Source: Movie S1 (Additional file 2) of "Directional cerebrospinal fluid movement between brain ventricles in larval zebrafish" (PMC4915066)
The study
The authors measure how cerebrospinal fluid moves between the brain ventricles of living zebrafish larvae, before the choroid plexus has matured, and test possible roles of heartbeat and cilia.

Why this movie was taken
To look at cilia directly. Larvae carry Tg(βact:Arl13b-GFP), which labels cilia (shown in grey, bright on dark). They were soaked in 40 mM BDM for 10 min to stop the heart, then imaged by light-sheet microscopy in 20 mM BDM plus Tricaine. Images were taken at 57.22 frames per second (about 0.017 s apart) and registered to remove drift. The telencephalon, diencephalon/mesencephalon, rhombencephalon and spinal canal were recorded; the first and last frames show different fields, so regions probably follow one another, but which is which is unsure. Playback speed and scale are not known.

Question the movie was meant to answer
Do any of the cilia in view move, and if so, which ones, where and how?

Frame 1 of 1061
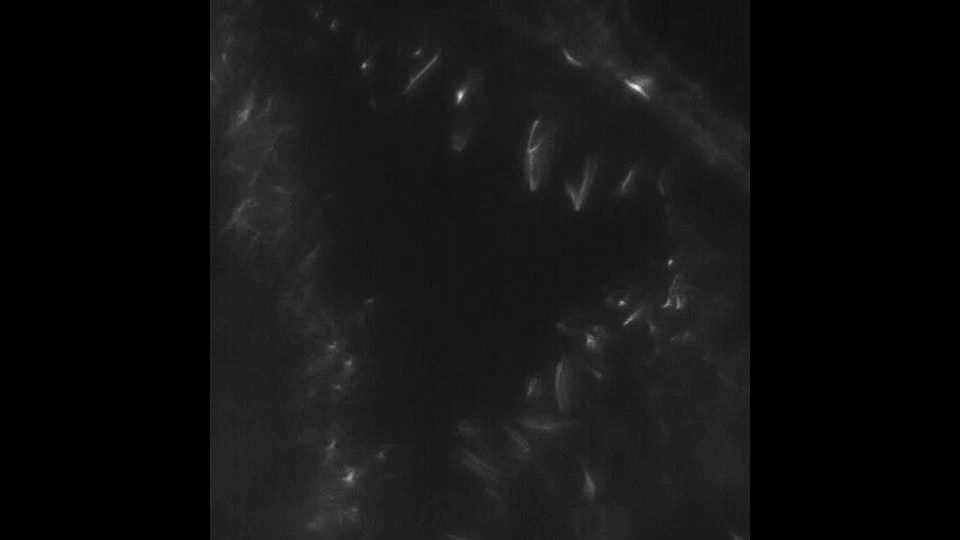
The neuroepithelium encloses a fluid-filled brain ventricle, and its cells extend cilia from their apical surfaces into the cerebrospinal fluid (CSF). Arl13b-GFP marks the ciliary membrane, so cilia shine along the walls while the CSF-filled lumen stays dark. Which ventricle this is remains unsure; the oblique band of tissue beyond the upper cilia may be part of its roof or the overlying skin.

In other work, motile cilia bend because dynein arms slide axonemal microtubules, driving nearby fluid, whereas primary cilia mainly sense signals and do not beat. Heartbeat also pushes CSF. BDM, which inhibits muscle myosin, stops the heart, so fast, repeated bending that persists would point to the cilia's own motors.

At this moment the cilia differ from one another. One near the upper wall is a single crisp line, whereas neighbours spread into a V, whose joined end points into the lumen, and a narrow loop, and several along the lower wall form broad, faint streaks. These shapes could record cilia sweeping during one exposure, but paired, tilted or defocused still cilia would look similar, so one frame cannot tell beating from stillness. Along the opposite wall, cilia are crowded and hazy, and their state is unreadable.

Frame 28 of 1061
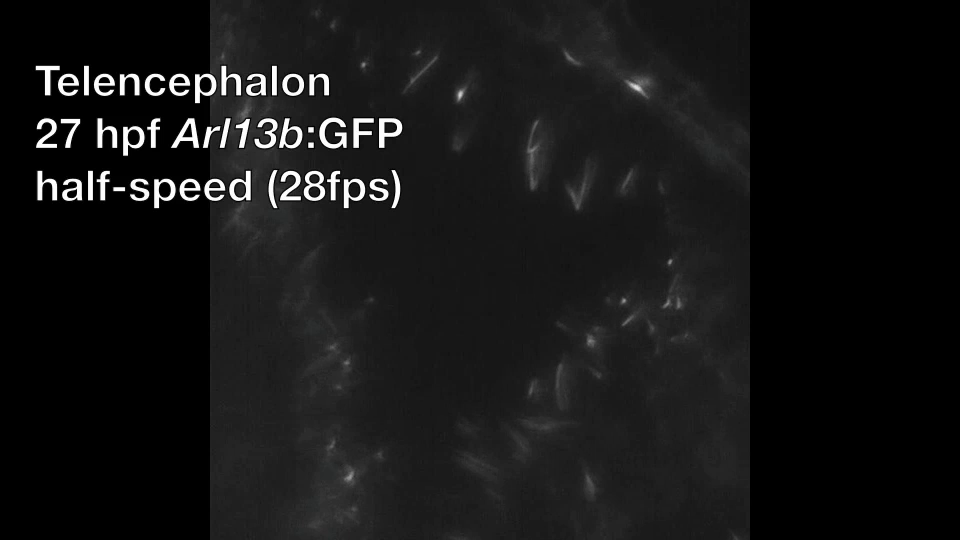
This is the telencephalic ventricle at 27 hpf, as the label now confirms, which settles the region and age left open earlier. If each movie frame is one recorded frame, about half a second of real time has passed.

The cilia keep their places, and the differences between them hold. The straight cilium near the upper wall stays one crisp line, so it is probably immotile over this interval. Its neighbours keep their V and narrow loop, and the cilia of the lower wall remain broad streaks with only subtle changes in outline. No cilium can be followed through a stroke.

Such stable fans would need a beat fast enough for each exposure, at most about 17 ms, to average a whole cycle. In other work, motile cilia of the zebrafish spinal canal beat at roughly 13 to 45 Hz (PMC6989091), slow enough that successive exposures should catch different parts of the stroke. Paired or tilted still cilia are therefore the simpler reading, and beating remains possible rather than shown. Nothing suggests that cilia started or stopped moving.

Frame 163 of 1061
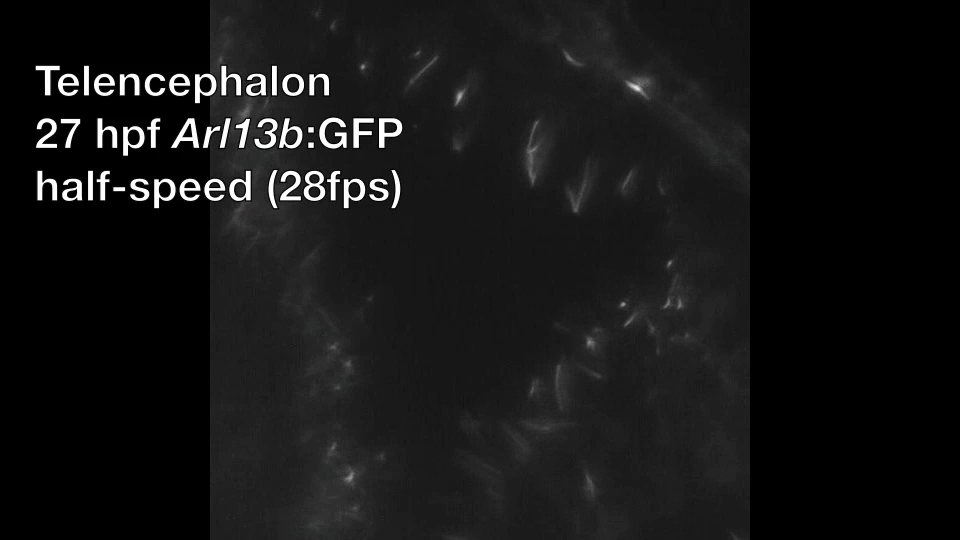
The telencephalic cilia mostly hold still, and the movement that does occur is slow and local. The label's half-speed 28 fps matches the 57 fps recording, so about 2.4 s passed. The V-shaped cilium, the neighbouring loop and the bowed cilium on the lower wall keep nearly the same outline from one frame to the next, and their brightness drifts gradually rather than flickering, as expected of still cilia that are paired, curved or tilted and shift slightly through the light sheet. Dynein-driven strokes at different phases should instead reshape them between successive exposures.

A short rod on the lower wall, near the corner where it approaches the upper cilia, moves most. It tilts a few degrees one way and then swings back past its starting angle by a net change of nearly ten degrees, taking about a second, while its neighbours stay put. That is far slower than ciliary beating in other work, so an immotile cilium nudged by CSF or thermal agitation is likely.

The straight cilium near the upper wall looks faintly doubled toward one end for part of the interval, but its angle changes by only two or three degrees. Several compact spots on the walls barely change and could be still or end-on cilia.

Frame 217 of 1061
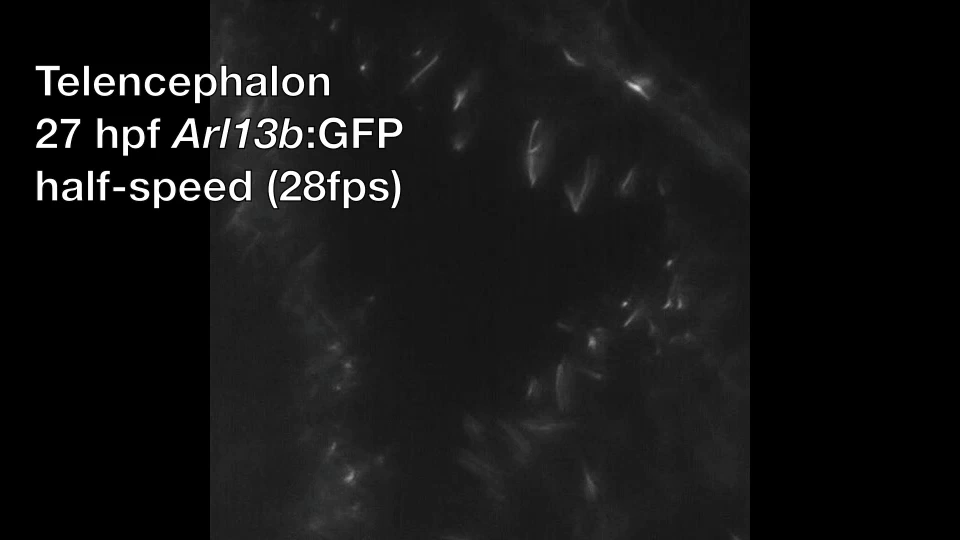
The telencephalic cilia hold their posture through another second or so, and none makes a stroke. On the lower wall, one bowed cilium keeps a bright curved edge with fainter signal beside it. The balance between edge and fill varies only slightly and gradually, so a swinging axoneme sampled at different phases is unlikely, and a curved or tilted still cilium, or two lying close together, fits better. The V-shaped cilium and the loop likewise keep their outlines without widening or travelling.

Close by on the same wall, a compact spot and a short pair of cilia keep their form apart from slight jitter, while the rod nearer the corner again rocks by several degrees over a few tenths of a second. Unsynchronised rocking of single cilia suits passive movement in CSF, although weak active bending cannot be ruled out.

Neighbours do not change shape together, so no coordinated wave is evident, and nothing here traces flow. End-on cilia, or beating fast enough to average out within each exposure, could still hide movement.

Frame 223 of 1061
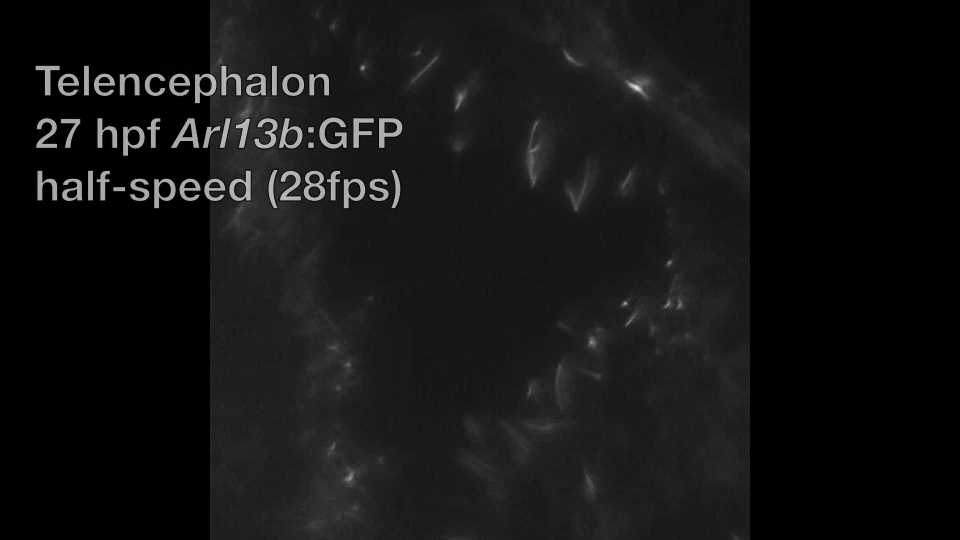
The telencephalic cilia show no new behaviour over these six frames, roughly 0.1 s of real time. The V-shaped cilium, its looped neighbour and the bowed cilium on the lower wall keep their places and outlines, with only small brightness shifts. The compact spots and the straight cilium also hold their form.

The brevity is still informative. A cilium beating at the 13 to 45 Hz reported for the zebrafish spinal canal (PMC6989091) would pass through one to several cycles in this time, and exposures of at most 17 ms should catch it in different positions. None of these cilia does so, which favours stillness. A beat locked close to the sampling rate, or one fast enough to fill every exposure evenly, could escape notice, but it would be surprising for all the fanned cilia to share that.

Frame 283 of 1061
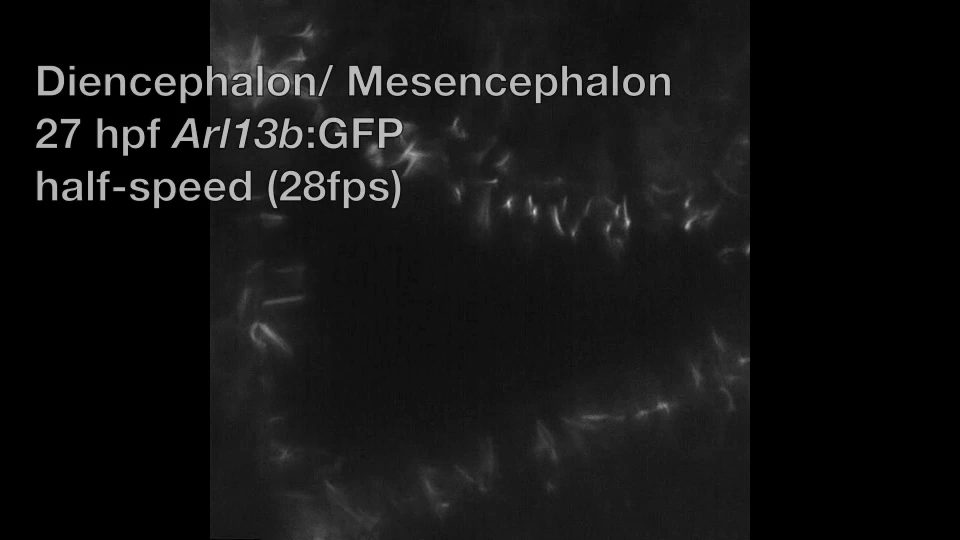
The movie now moves to a second brain region, the diencephalic/mesencephalic ventricle, so the altered layout reflects a new field, not a response of the telencephalic cilia. Until the switch, those cilia kept their places and outlines with only small brightness shifts.

The neuroepithelium here also extends Arl13b-positive cilia into a dark, CSF-filled lumen. They crowd one long wall in a closely spaced row of short arcs, Vs and narrow loops. At the end wall, a few project almost straight into the lumen, one as a crisp rod beside a hooked or looped neighbour. Along the opposite wall, several form faint fans, while a few lie nearly flat against the surface.

The fans and loops resemble those of the telencephalon, which stayed steady and gave no clear sign of beating. Over the roughly 0.3 s seen here their outlines also hardly change, so paired, curved or tilted still cilia are the simpler reading, though a stroke averaged within each exposure remains possible. The rod is a candidate for an immotile cilium.

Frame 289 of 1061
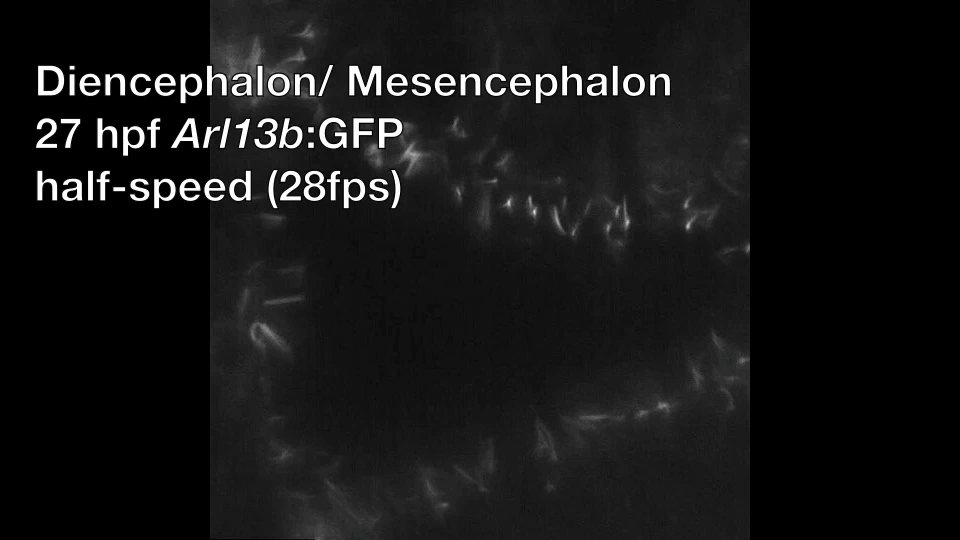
The cilia of the diencephalic/mesencephalic ventricle show no clear new behaviour over these six frames, about 0.1 s of real time. On the end wall, the rod-like cilium keeps its length and angle while its looped neighbour keeps the same outline. The Vs and loops crowding the long wall and the fans opposite also stay in place, with only small shifts in brightness and sharpness, no larger than the flicker between neighbouring frames.

For the rod, this fits an immotile cilium, possibly a primary one, though a stroke toward or away from the viewer would be hard to see. The steady fans and loops leave the same two readings as in the telencephalon: dynein-driven beating fast enough for each exposure to average much of a stroke, or still cilia that are curved, paired or tilted. Motility in this ventricle is therefore possible but not yet shown, and a longer stretch is needed to see whether individual envelopes fluctuate independently.

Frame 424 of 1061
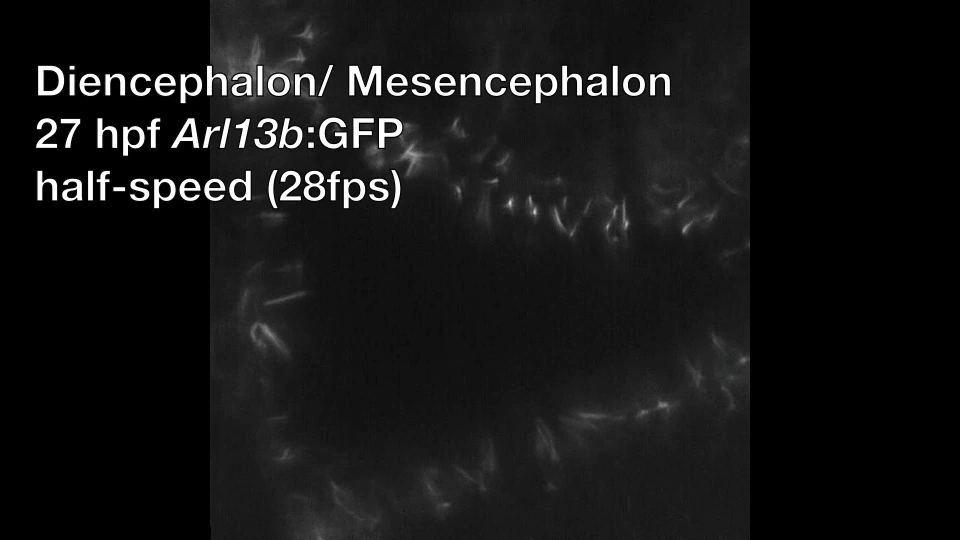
A rod-like cilium on the end wall slowly swings about its base over roughly 2.4 s in the diencephalic/mesencephalic ventricle. Its base stays anchored while its free tip tilts away from the looped neighbour by several degrees, and the new angle largely persists from midway through the interval. The neighbour keeps its outline, so whole-tissue drift is unlikely. The rod also stays crisp and straight, unlike a cilium sweeping through a dynein-driven stroke. It is therefore probably immotile but flexibly anchored, nudged by local CSF movement or thermal agitation; this qualifies my earlier view that it holds its angle.

Along the long wall, the Vs and compact spots barely change. One loop loses and regains signal at its lumenal end, and a nearby cluster changes from two bright points to an oblique streak, while a cilium farther along fades. Such unsynchronised changes could come from beating, but slow tilting through the light sheet fits too, so motility here remains unproven.

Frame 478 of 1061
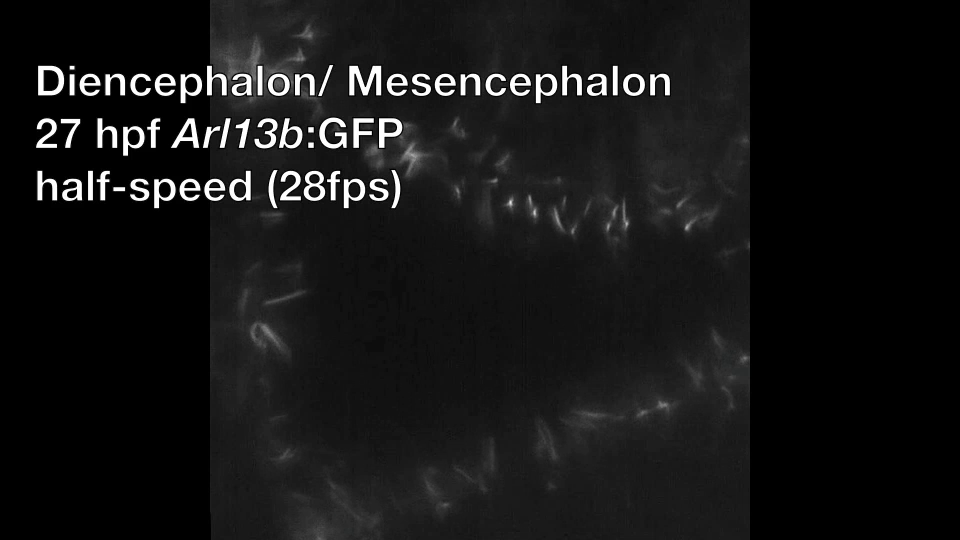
The diencephalic/mesencephalic cilia hold their positions and overall shapes for about 0.9 s, and none shows a clear stroke. On the end wall, the rod-like cilium keeps its length and the angle it had reached, beside an unchanged looped neighbour. The earlier swing was therefore not part of a regular rhythm at around one cycle per second, which favours passive tilting of an immotile cilium over dynein-driven beating.

Along the long wall, the compact spots and the V persist. The neighbouring loop again varies in signal at its lumenal end, which is fainter by the close, leaving its two arms more distinct. The cilia lying along the opposite wall also keep their arrangement. The loop's flicker could reflect a fast stroke or slight movement through the light sheet, as before. Most crisp cilia here are probably still, whereas the faint fans remain undecided, since beating averaged within each exposure could also look steady.

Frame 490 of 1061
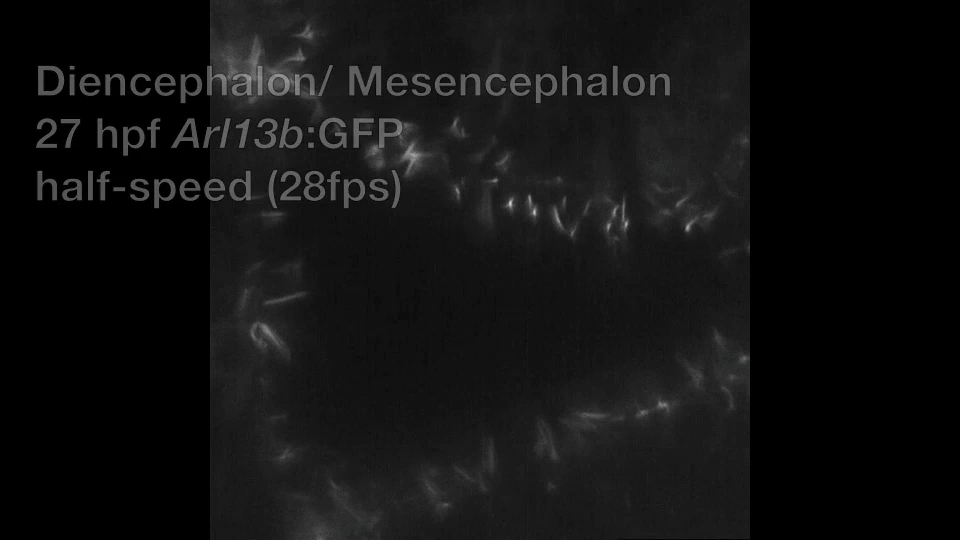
The diencephalic/mesencephalic cilia do not change their behaviour over these twelve frames, about 0.2 s of real time. On the end wall, the rod-like cilium keeps its length and angle and its looped neighbour keeps its outline, which again fits an immotile cilium resting in nearly still CSF. The V and loop on the long wall and the fans opposite stay anchored, and their small shifts in brightness are no larger than the flicker between neighbouring frames.

The fading label now uncovers more of the corner where the end wall meets the long wall. The neuroepithelium there carries a hazy cluster of Arl13b-positive cilia, with a few distinct strands among them. They are too crowded or out of focus to separate sweeping from overlap, so they add to the ciliated surface seen here but do not yet show whether any of these cilia beat.

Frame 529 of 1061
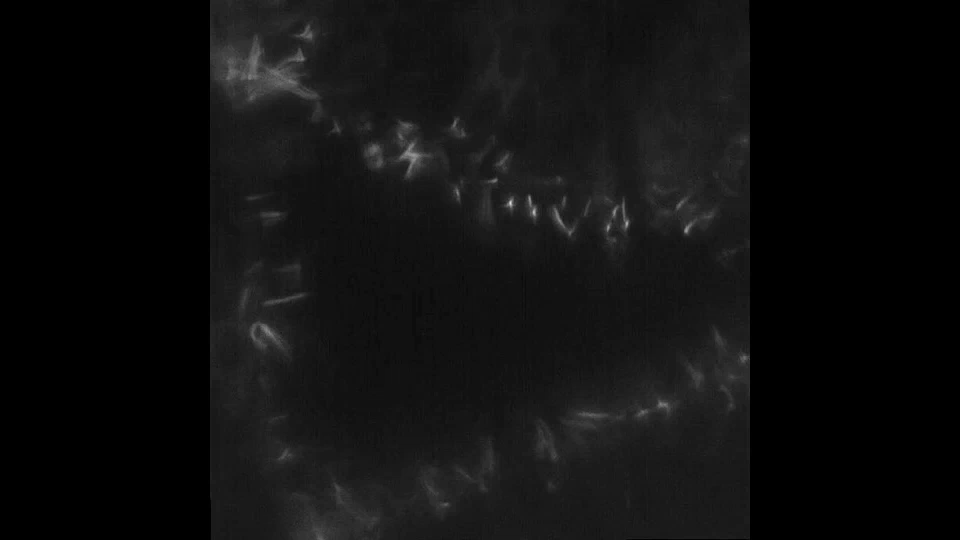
The diencephalic/mesencephalic cilia keep their positions and overall shapes for about another 0.7 s, with no stroke that can be followed. The rod-like cilium on the end wall holds nearly the same angle and its hooked neighbour the same outline, extending the case that the rod is immotile. On the long wall, the V and the loop vary slightly in sharpness without widening or travelling.

With the label gone, the end wall shows two more short cilia nearer the corner. One has a crisp edge beside a fainter wedge, and a broad, faint patch lies close to the rod. Such shapes could be narrow sweeps blurred within each exposure, or still cilia tilted through the light sheet; their persistence does not decide between these.

The corner cluster resolves into long, overlapping strands that keep their arrangement, so nothing indicates a slow, collective sweep there. Fast, small-amplitude beating remains possible.

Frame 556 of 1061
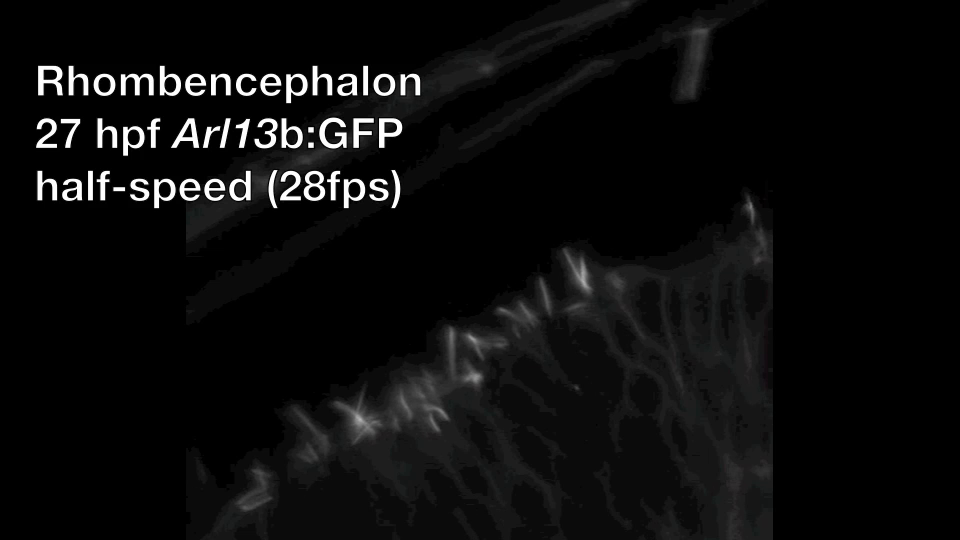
The rhombencephalic ventricle now comes into view, so the new anatomy is a change of region, not a response in the diencephalic/mesencephalic cilia. Elongated neuroepithelial cells reach toward the CSF, outlined faintly, probably by Arl13b-GFP that spills into the plasma membrane. Their apical surface carries a dense row of cilia, including straight rods, Vs and crossing strands. Across the lumen lie thin sheets, probably the ventricle roof and overlying skin.

The inner sheet bears one striking cilium-like projection, a broad band with nearly parallel sides hanging into the CSF. Dynein-driven sweeping blurred within each exposure could give this width, but a single cilium pivoting at its base should make a fan; several adjacent or defocused cilia also fit.

Over the roughly 0.4 s shown here, the band and the crowded cilia keep their places and outlines, with no stroke that can be followed. Beating in the hindbrain is therefore still undecided.

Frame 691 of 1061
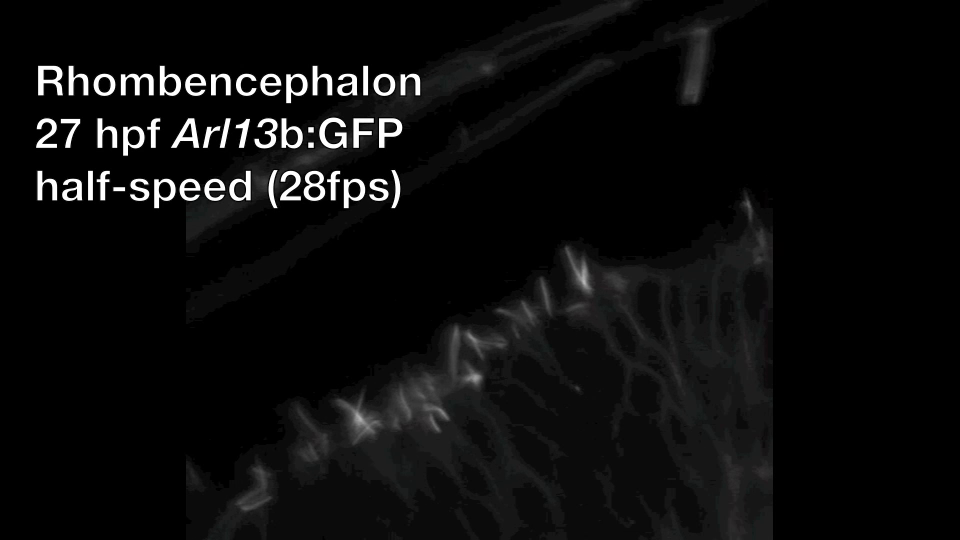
Several rhombencephalic cilia shift independently over about 2.4 s, but none goes through a stroke that can be followed. The projection on the inner sheet stays attached while its free end changes slowly: it widens a little and leans slightly further, then narrows, brightens along one edge and swings back by about four degrees. These changes take a second or more and do not flicker between frames, so they suit a flexible cilium or bundle turning passively in CSF and through the light sheet better than a rapid dynein-driven sweep, although a stroke averaged within each exposure cannot be excluded.

On the neuroepithelium, one arm of the tall V keeps its line while the shorter arm closes against it and reopens from a shared base. Farther along, a rod-like cilium tilts by roughly ten degrees and looks slightly bowed. Dynein-driven bending could cause both, but so could passive pivoting in CSF. Most other rods and crossing strands keep their places, so no coordinated wave is evident.

A compact spot beside the inner sheet brightens, jitters and fades. It could be a cilium tip or cell process entering the light sheet, or a trapped particle, so it does not establish flow.

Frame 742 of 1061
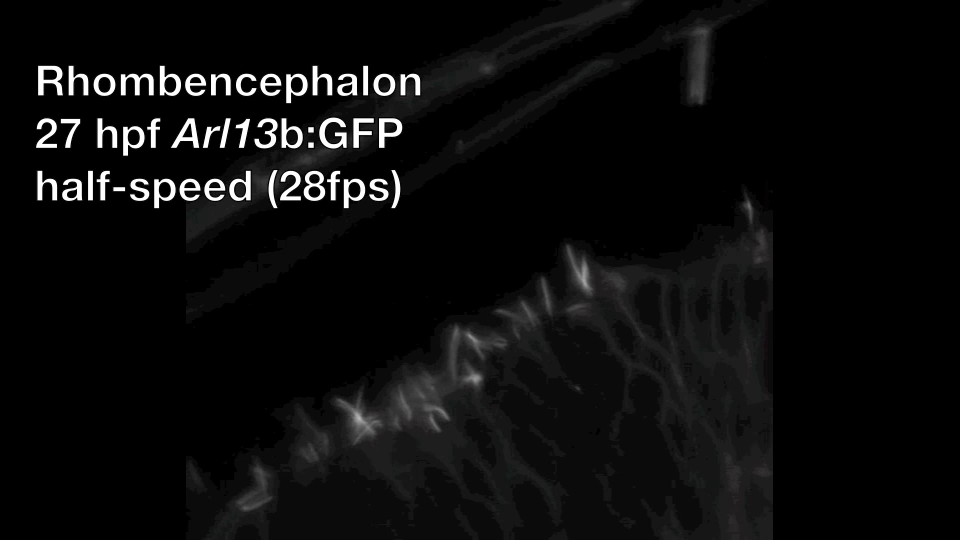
The projection on the inner sheet slowly pivots in the rhombencephalic ventricle over about 0.9 s. Its attached end stays almost in place while its free end moves steadily in one direction, a tilt of about six degrees, and both edges shift together with little change in width. The sheet and nearby neuroepithelium do not follow, so tissue drift is unlikely. This slow, one-way motion looks more like passive reorientation in CSF than a dynein-driven stroke. Fast beating could still be blurred inside the broad band, but the tilt itself is not evidence for it, and a flexible bundle could tilt this way.

On the neuroepithelium, the tall V keeps its longer arm while the shorter one varies slightly in separation and brightness. The neighbouring rods and crossing strands hold their places, so most are probably immotile, or their strokes are too fast or small to resolve. No coordinated wave appears.

